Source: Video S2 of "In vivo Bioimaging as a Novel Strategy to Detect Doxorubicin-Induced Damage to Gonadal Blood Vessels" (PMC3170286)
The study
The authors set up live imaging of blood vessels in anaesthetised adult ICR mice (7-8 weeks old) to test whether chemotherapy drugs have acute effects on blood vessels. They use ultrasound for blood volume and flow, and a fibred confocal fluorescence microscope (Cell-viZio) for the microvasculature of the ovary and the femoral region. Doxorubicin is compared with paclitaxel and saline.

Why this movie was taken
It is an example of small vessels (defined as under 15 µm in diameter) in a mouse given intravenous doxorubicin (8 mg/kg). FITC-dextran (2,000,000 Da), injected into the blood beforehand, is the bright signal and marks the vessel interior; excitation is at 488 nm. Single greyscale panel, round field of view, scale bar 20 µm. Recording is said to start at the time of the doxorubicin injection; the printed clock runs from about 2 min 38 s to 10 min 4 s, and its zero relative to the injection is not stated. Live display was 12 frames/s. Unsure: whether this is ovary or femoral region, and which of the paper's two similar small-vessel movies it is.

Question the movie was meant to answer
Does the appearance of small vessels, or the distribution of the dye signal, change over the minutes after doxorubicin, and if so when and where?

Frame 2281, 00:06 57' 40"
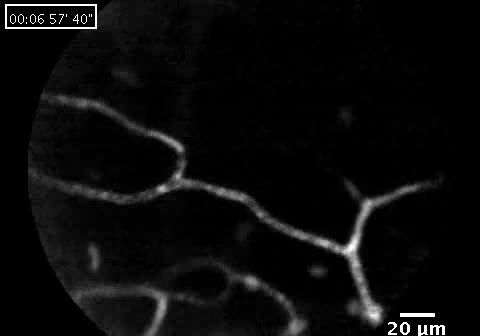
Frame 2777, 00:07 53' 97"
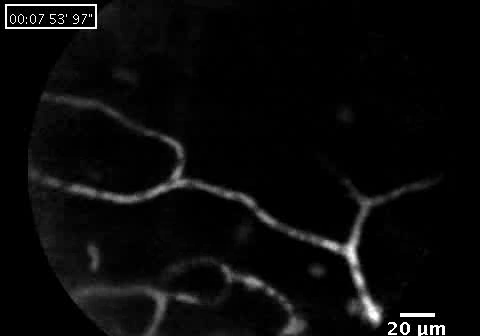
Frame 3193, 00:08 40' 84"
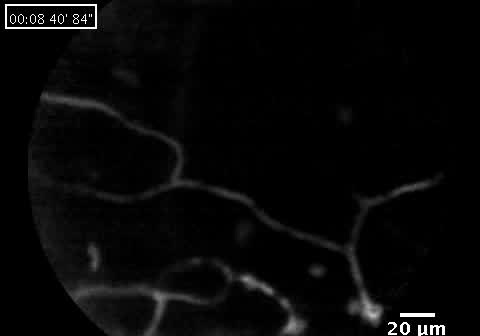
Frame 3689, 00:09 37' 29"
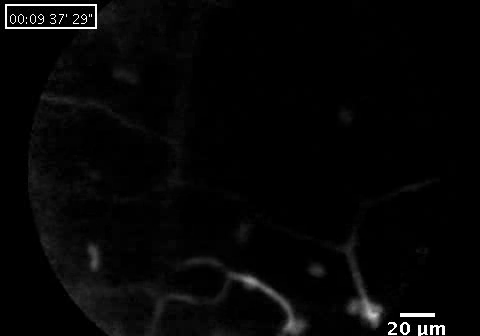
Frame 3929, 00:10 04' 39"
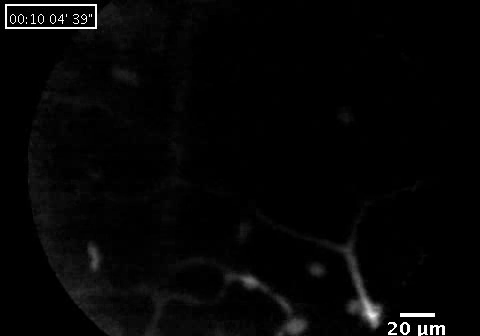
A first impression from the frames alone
A former outlet branch becomes an inlet as the main supply fails. Seen: at about 2 min 56 s, plasma that had reached the far fork filled the start of both left branches, as expected if both were outlets. After the collapse, fresh dye stands at the outer end of the upper left branch, and the notes follow cells from it toward the far fork and out by the lower left branch. At 9 min 13-26 s this branch is brighter than the middle capillary. Inference: pressure at the far fork fell below that of a neighbouring vessel, so the mesh rerouted blood backward through that branch. This would be collateral supply during failure, not passive fading.

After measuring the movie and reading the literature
A capillary reverses as its main supply fails
In one doxorubicin-treated mouse, a small vessel that had carried blood away from a branch point began to swing back and forth and then, for about twelve seconds, carried blood slowly toward it, while the vessel that normally fed the area lost its flow.

The first reader claimed that a branch which drained a fork later fed it. In this one fork, one movie and one mouse, that is what the pixels show. What caused it is untested: no pressures, no view of the outside source and no control movie with a fork.

Before collapse, flow is too fast for the 0.79 s frame spacing, so I asked where plasma patterns sit at one instant. If the middle capillary feeds the fork and both left branches drain it, a plug should split and sit at matching distances in both. Upper-left and lower-left patterns match this way in 3 of 3 windows up to frame 2310 (0.27, 0.25, 0.15; null 99th percentile 0.11-0.13), while pairs with the middle capillary do not in 6 of 6. Frame 540 shows such a split plug. As flow slows, displacement agrees: middle capillary toward the fork, upper-left branch outward.

From about frame 3165, fresh plasma enters the outer end of the upper-left branch and 4 of 4 dark-cell tracks run to the fork at about 8-15 um/s. The middle capillary brings blood in at about 4 um/s and one cell leaves by the lower-left branch at about 16 um/s. The line search backs the upper-left direction against its opposite and against shuffled frames in this bout, about 12 s long. A second bout (3557-3613) is visible by eye but fails that control, and two automated trackers gave mixed signs.

The change is not a single switch. Bright fronts push out of the fork and retreat from about frame 2410, some 80 s earlier, while the trunk still looks full. The right arm swings with the left at zero lag (r = 0.71; detrended 0.68, null maximum 0.26), though unevenly, and the link is lost after 3165. One cell in the right arm also moves inward.

The simplest account, an inference, is that trunk pressure sagged until its outlets lay below their neighbours. 'Collateral supply' is too strong: inflow was brief and slow and did not keep the mesh lit. Microthrombi are proposed in a follow-up paper; probe pressure, anaesthesia or laser exposure cannot be excluded.

The source paper uses this field in Fig 3A for narrowing and signal loss and does not discuss flow direction in the passages read. Reversal after upstream blockage is established in brain. This is a known behaviour in a new setting, seen once.

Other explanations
1. Passive fading only: fading is real but does not explain 4 of 4 cell tracks moving toward the fork, the longest about 85 um. About 3%.
2. UL was always an inlet: against it are the mirror test (3 of 3 windows), the frame 540 plug pair and outward displacement at 2520-2800. About 4%; the early evidence is indirect because cells could not be followed.
3. Drift or focus change mimicking flow: drift under 1 px late, and UL and MID patterns move in different image directions. About 2%. Probe pressure as the cause of trunk failure stays open, about 15%.
4. Pressure rise in neighbouring vessels: would also reverse UL and R; trunk and MID dim and slow together, so trunk loss is simpler. About 20%.
5. Local block in UL: would stop UL rather than reverse it. Under 5%.
6. Laser exposure causing stasis (488 nm): no unexposed field exists to test it.

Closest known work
Nearest, PMC8421069 (passages opened): simulated capillary occlusions in mouse cortex; it states that single-capillary occlusion in vivo causes flow reversal downstream (citing Nishimura 2006) and that reversal is common with two inflows and two outflows. Same: outlets and inlets swap after supply loss. Differs: brain, imposed occlusion, mostly simulated.
PMC2890583 (passages opened): blood enters middle cerebral artery branches backward through collaterals after occlusion; larger vessels, brain, 24 h readout.
PMC3779248 (passages opened): follow-up work, proposes microthrombi for acute doxorubicin flow loss; no reversal in the passages returned.
PMC7067739 (not opened; opening of abstract only): pial collaterals in stroke.
Left as new: only the setting (ovary or femoral mesh after doxorubicin) and the to-and-fro phase before reversal, in one mouse. No paper found reports these, in openly licensed titles and abstracts only.

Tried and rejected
Direct streak reading before frame 300: impossible at 0.79 s sampling; replaced by the mirror test.
Automated shear search: unstable signs. It gave UL -22 um/s (outward) at 3228-3277, against my reading, but +9.3 at 3172-3221; it fails on sparse, regularly spaced cells.
Nearest-neighbour linking: in UL 3165-3284 it gave one outward (-9.3) and one inward (+7.0) track, and at 3536-3648 three outward and two inward; its links in MID are also contradictory. Discarded because it failed on tracks plainly visible, but these results do not support the second bout.
Line search: only 12 shuffles at half the speeds, so a weak null; it found UL bout 1, MID and R but not the fast LL cell at 3172-3284. LL outflow at 3417-3536 is marginal (-0.14; opposite and shuffled both -0.11).
Unskipped frames of the main file: refused.
Narrowing as cause of fading: in the large upper vessel width goes 5.0 to 4.4-4.7 um while height falls 153 to 14, and its cells freeze at about frame 305, which fits stopped blood losing signal, perhaps by bleaching (untested). Against generalising: UL, MID and LL do thin (4.6 to 3.8, 4.7 to 3.5, 5.1 to 4.1 um).

